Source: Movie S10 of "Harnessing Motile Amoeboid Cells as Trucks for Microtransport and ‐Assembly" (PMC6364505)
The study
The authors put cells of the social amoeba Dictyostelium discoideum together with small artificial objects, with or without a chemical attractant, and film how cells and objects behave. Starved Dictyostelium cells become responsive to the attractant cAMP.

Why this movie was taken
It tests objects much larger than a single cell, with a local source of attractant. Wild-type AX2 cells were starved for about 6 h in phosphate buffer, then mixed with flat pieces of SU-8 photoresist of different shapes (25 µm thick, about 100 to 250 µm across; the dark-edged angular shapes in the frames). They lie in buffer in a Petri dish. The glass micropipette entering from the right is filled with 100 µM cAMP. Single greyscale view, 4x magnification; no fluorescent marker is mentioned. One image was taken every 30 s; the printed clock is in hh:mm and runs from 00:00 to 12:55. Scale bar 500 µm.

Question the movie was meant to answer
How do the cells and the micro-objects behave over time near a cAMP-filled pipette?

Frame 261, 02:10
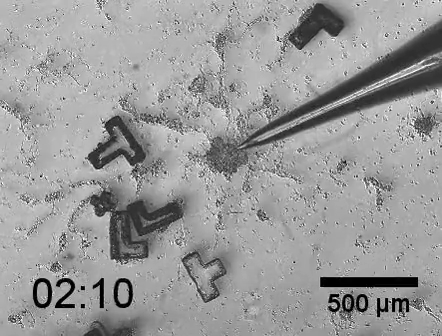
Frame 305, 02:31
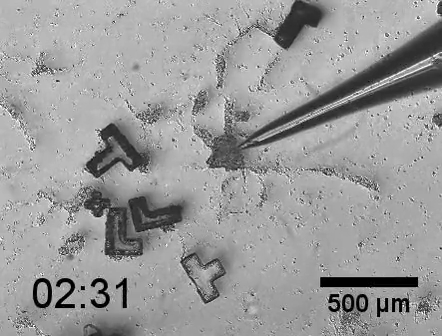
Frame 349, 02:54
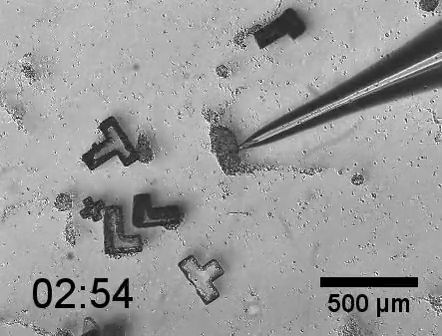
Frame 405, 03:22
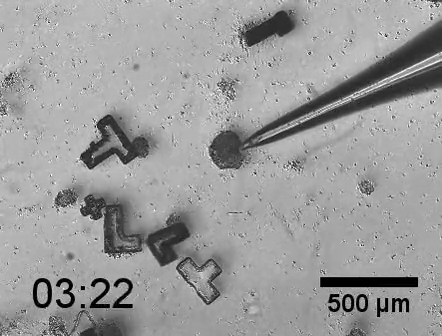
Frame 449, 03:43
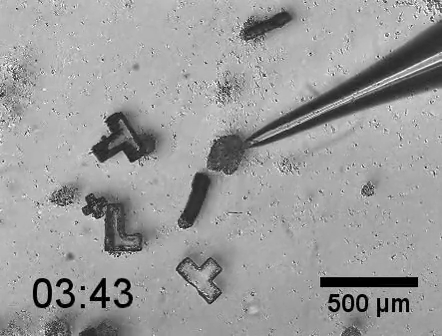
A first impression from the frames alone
Satellite aggregates repeatedly loosen and recondense over tens of minutes while the tip mound stays compact. Seen: the aggregate above the mound is a round ball at 02:54, a loose cloud at 03:19, denser at 03:42, looser at 04:03, gathered again at 04:12 and dispersed by 04:48. The right-hand aggregate is compact until about 04:12, loose at 04:48-05:01, tighter at 05:30 and spread out at 05:54. The clump beside the cross is a tight ball at 05:10 and loose at 05:30. The mound at the pipette never opens like this. Established: aggregation-stage cAMP waves recur every several minutes, so an alternation this slow is not one pulse per cycle. Inference: small groups may sit near a threshold between cohesion and dispersal, set by adhesion, cAMP and phosphodiesterase balance, group size or oxygen, while the large or pipette-fed group sits above it. A slow collective oscillation of this kind is not explained by the background.

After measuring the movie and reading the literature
Small slime-mould clumps loosen, partly regather, then dissolve
In one recording, all four followed small clumps around a compact cell ball at a chemical-filled pipette came apart over hours, at least one of them with partial regatherings, and much of their material later streamed to the ball.

The test for a regular slow oscillation came out against it, and the tests for cause cannot be run on these files. What remains is a simpler event: small clumps that dissolve, with some backward steps.

Starved Dictyostelium cells gather by cAMP signalling. Here they build one mound at the pipette and several satellites. All four satellites inside the field loosen. The right one is a tight ball until about 04:36, then sends cells outward, more than triples its textured area and ends as a stream to the mound. The clump above the tip opens from about 02:58, the one at the T-corner from about 03:48, and the one by the cross from about 05:00. Three clumps at the field edges also loosen, though each is cut off. Single cells are seen leaving, and pipette sharpness and position are steady, so focus and drift are excluded. The tip mound stays compact by eye; my boxes were too contaminated to quantify it.

Recondensation is secure in one of four. Around the right satellite the ring signal runs 88, 321, 204, 389, 259, 497 against noise of 24, and crops show it drawing in and spreading again. It never returns to its compact value. Traces for two others also reverse, but arriving cells or the moving cross blur them; the T-corner was not measured. None of the four becomes a smooth ball again. The 'tight ball' at 05:10 is a core within a halo.

Gaps are 28 and 27 minutes in one satellite, 40 and 85 in another, 89 in a third. Autocorrelation is no stronger than in a control area, where the peak finder also fires once, though at small size. Irregular loss and recapture is enough.

Why the clumps fall apart is untested. I favour weak cohesion in small groups with recruitment by the dominant mound. In the four interior satellites the order of opening follows distance from the tip, but early loosening at the left edge speaks against a front. Size and nearness to the pipette cannot be separated with one mound. No other movie clearly repeats it: S9 shows one milder spill, S4 only merging behind opaque beads, and S8 is no fair test.

The source paper does not report it; Figure 3 shows only clumps at 3 h and their absence later. The nearest opened paper, PMC6478855, cites aggregation, dissociation and re-aggregation in tgrC1 mutants. A partial, aperiodic version in wild type is a modest new case.

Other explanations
(1) Slow collective oscillator, 20-60 min: 0.08. For: gaps of 28 and 27 min in 1 satellite. Against: 40/85 and 89 min in the other two measured, and autocorrelation no better than control.
(2) Pipette or mound cAMP pulling cells out or flattening local gradients: 0.25. For: in 4 of 4 interior satellites onset order follows distance from the tip (about 330, 570, 760, 980 um, approximate); cells finally stream there. Against: cells leave in all directions, and the left clumps loosen as early as ~03:00 at a far distance.
(3) Developmental reversal or poor submerged development (oxygen, late adhesion): 0.2. Untested; re-streaming within 1-2 h argues against full dedifferentiation.
(4) Objects tipping and shearing clumps: contributes perhaps at the T-corner, cannot explain the free right and above satellites.
(5) Focus, drift or compression: <0.03. A few blocky compression patches exist but not moving cells.

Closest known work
Nearest opened: PMC6478855 (passages). It cites tgrC1 (lagC) mutants as undergoing 'cycles of aggregation, dissociation and re-aggregation', perhaps through cAMP signalling problems. Same: aggregates loosen and partly regather. Different: mutants there, wild-type AX2 here, submerged beside a cAMP pipette and a stable mound. It also gives wave periods of about 8 min falling to 2-3 min, so these reversals are not one per wave.
PMC4404348 (passages): tgrC1-null cells arrest as loose aggregates; no cycling in the passages read.
PMC3547869, PMC6592521, PMC7190356: only abstract openings seen (collective contact oscillation; TERT and aggregate size; dedifferentiation within 24 h), not opened.
Left as new: a partial, aperiodic version in wild-type satellites in one movie. The primary cycling paper cited by PMC6478855 was not opened, and eight searches do not prove absence.

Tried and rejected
Radius of gyration and darkest-pixel depth in fixed boxes: contaminated by neighbouring cells, SU-8 pieces and scale-bar text; the a check 'ctrl_empty' box overlapped the scale bar. Ring/core energy with dark objects masked replaced them, but the centres are fixed, so core values change when a clump drifts; the right-low control ring lies near the right satellite and the scale bar. Texture energy is a proxy, not cell number. Autocorrelation test for a period: failed. Distance-ordered front: order fits 4 interior satellites, contradicted by early loosening at the left edge. Not done: cross-correlation between satellites, stability versus cell number, quantified mound compactness.

